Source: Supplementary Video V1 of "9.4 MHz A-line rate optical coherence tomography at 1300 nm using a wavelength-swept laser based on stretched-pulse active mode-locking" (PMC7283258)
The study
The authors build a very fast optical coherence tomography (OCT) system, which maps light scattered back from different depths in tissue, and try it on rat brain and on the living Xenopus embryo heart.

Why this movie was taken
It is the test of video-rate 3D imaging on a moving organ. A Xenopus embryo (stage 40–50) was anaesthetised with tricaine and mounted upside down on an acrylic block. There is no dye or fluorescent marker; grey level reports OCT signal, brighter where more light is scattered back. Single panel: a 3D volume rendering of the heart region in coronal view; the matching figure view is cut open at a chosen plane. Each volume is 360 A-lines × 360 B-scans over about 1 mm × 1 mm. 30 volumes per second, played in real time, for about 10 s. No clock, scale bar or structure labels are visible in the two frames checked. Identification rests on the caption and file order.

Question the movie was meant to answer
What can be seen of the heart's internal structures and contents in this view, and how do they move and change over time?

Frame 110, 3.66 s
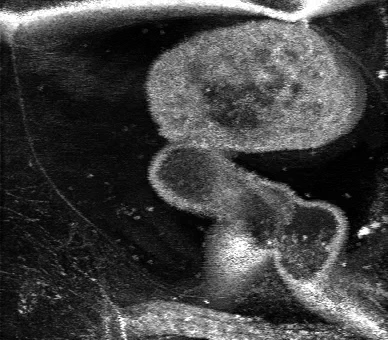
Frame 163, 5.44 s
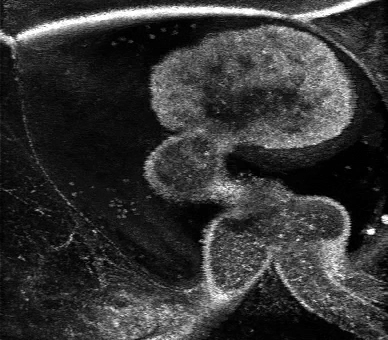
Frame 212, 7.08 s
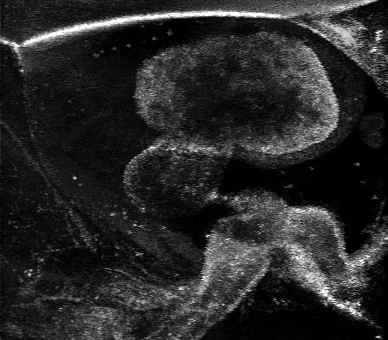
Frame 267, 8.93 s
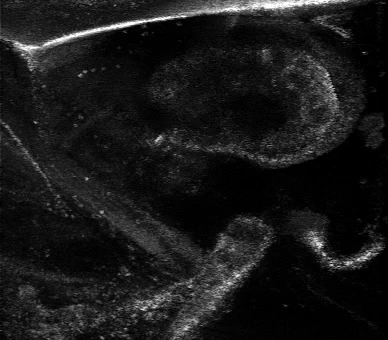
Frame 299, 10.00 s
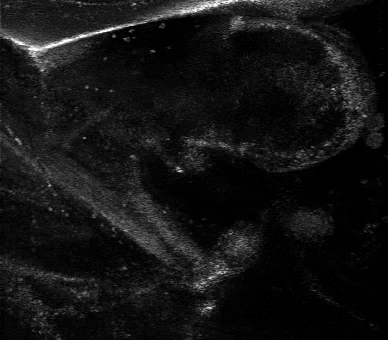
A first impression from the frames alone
The atrium takes over the space the ventricle vacates, so the outer heart outline on that side hardly moves. Seen: the ventricle's atrial-side margin pulls inward strongly with each contraction (5.13 vs 5.40 s, 6.85 vs 7.08 s, 8.83 vs 8.93 s). The outer edge of ventricle plus atrium stays almost in place. On the opposite side the ventricle also retracts, but there only the pericardial fluid space and the swelling conus take up the room. Inference: ventricular contraction may help draw venous blood into the atrium by pulling on its wall inside a nearly constant-volume envelope, in addition to venous pressure. Near-constant total heart volume and suction filling are known in some vertebrates with stiff pericardia. The notes describe the alternation but not the conserved outline or its one-sidedness. Section movement and heart tilt could mimic part of this.

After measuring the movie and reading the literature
Tadpole atrium refills as ventricle contracts; outline moves
In one tadpole heart the thin atrium expands as the ventricle contracts, but the heart's outer outline is not held still: in 6 of 6 measured beats it moved outward over most of the atrial side, and it looked nearly fixed only in a narrow sector beside the pericardial wall.

The decisive test of this claim, total ventricle-plus-atrium volume through the beat, cannot be run on rendered video, and no pressure or flow was recorded. What can be tested is the outline, in one embryo.

The ventricle sits above a thin-walled atrium, labelled beneath it in the source figure. The coronal movie is cut open at a plane, so the dim crescent beside the ventricle is the atrium seen below the cut. It widens as the ventricle contracts and narrows as it fills, at 2.2 Hz. That alternation is real.

The conserved outline is mostly not. I traced both edges along rays from the ventricle's centre for six beats. Over 10 to 50 degrees on the lower right, the outer edge moved outward as the ventricle became small in 6 of 6 beats at every angle, by 14 to 25 px. Peak-to-trough swings at 20 to 50 degrees were 26 to 42 px, against 45 to 50 px for the ventricle's opposite margin. At 20 to 50 degrees the ventricular edge did not retreat at all, so there was no vacated space for the atrium to take over. The claim holds only in a narrow sector beside the pericardial wall. At -10 degrees the ventricular edge retreated 10 to 20 px while the outer edge changed 1 to 2 px, but only 3 of 6 beats were measurable. Rough projected area of ventricle plus crescent falls about 17%; pericardial fluid presumably takes up the rest.

Timing is mixed. The early outward step is as prompt as ventricular contraction, which is compatible with a pull, but at 30 degrees the ventricle's own edge shifts the same way, suggesting tilt. The outer edge peaks after the ventricular section minimum in 6 of 6 beats at 20 to 40 degrees and 5 of 6 at 50; timed against the ventricle's left margin, that lag is inconsistent. In the axial movie the atrial edge also moves outward late in 6 of 6 beats at one level, though the re-expanding ventricle may push it. The other movies show the same volumes, so they are not replicates.

Suction filling is therefore not supported, and not excluded. Base motion drawing blood into the atria, incomplete constancy of heart volume and late atrial inflow are described in man, and OCT of Xenopus chambers through the cycle is published. The source paper mentions relative motion and size of heart parts; I found no outline or volume measurement in the passages and figures examined. What remains is an ordinary alternation and an over-general reading of a few frame pairs.

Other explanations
A. Nearly constant-volume envelope with suction filling (the reader's inference; about 12% as a material contributor). For: atrial growth begins with ventricular contraction, and the outline is nearly fixed at -10 deg in 3/3 measurable beats. Against: outward movement in 6/6 beats at 10-50 deg, projected area down about 17%, and a visible fluid space round the heart. Decisive volume, pressure and opened-pericardium tests cannot be run.
B. Static atrium merely uncovered by the ventricle (about 5% as the whole story). For: the crescent is a view below the cut plane. Against: the atrium's own free edge against black fluid moves in V1 and, from another direction, in V2 (6/6 beats each).
C. Sweeping cut plane produces the beat-locked change (under 3%). Against: the plane drifts once over 10 s while the change repeats in 6/6 beats. It probably does cause the slow change in crescent brightness and width.
D. Contact with the curved pericardial wall explains the still sector (about 65% for that sector). The heart is seen to reach the wall there, and the outer edge is mostly untraceable against it, so part of the stillness could be the wall edge itself. Contact was not measured.
No repeated frames were found.

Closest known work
Nearest: PMC7380006 (passages opened), human MRI. Same theme: total heart volume falls only partly in systole (4-11% cited; 7.2% variation in its healthy subjects), AV-plane motion draws blood into the atria, inflow outlasts peak outflow, minimum total volume precedes end systole and the maximum is just before atrial contraction. Differs: adult human, true volumes and flows.
PMC5307353 (passages opened): OCT of Xenopus hearts with atria, ventricle and AV valve from systole to diastole. Same organism and method; the passages read measure diameters and valve excursion, not outline or total volume.
PMC5330030, PMC7052588 (search abstracts only): AV-plane displacement gives about 60% of left ventricular stroke volume. PMC7677892 (abstract only): the pericardium limits epicardial motion normal to the surface.
My searches on suction filling in fish and amphibians returned nothing on point; that literature is recalled, not tested.
Left as new: only a descriptive outline measurement in one tadpole, with no new mechanism.

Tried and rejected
Automatic outer edge after about frame 215 jumps to a spurious 35 px at several angles, so beat counts use six beats, frames about 124-208. The 5-95 percentile swings in a check are inflated by these failures and not used. The left ventricular margin fails after about frame 218. Ventricular area at phases about 0.7-0.95 fails. The brightness-based ventricular edge drifts outward in later beats at 20-50 deg and picks up the truncus at 60-70 deg. V2 edges at y=225 and 235 in a check reach the window limit; y=215 fails late in 2/6 beats. AV-plane height in V3 was abandoned because the sagittal plane sweeps through different parts; by eye, the apparent direction of the ventricle's lower border changes with plane. Total volume cannot be recovered from renderings.

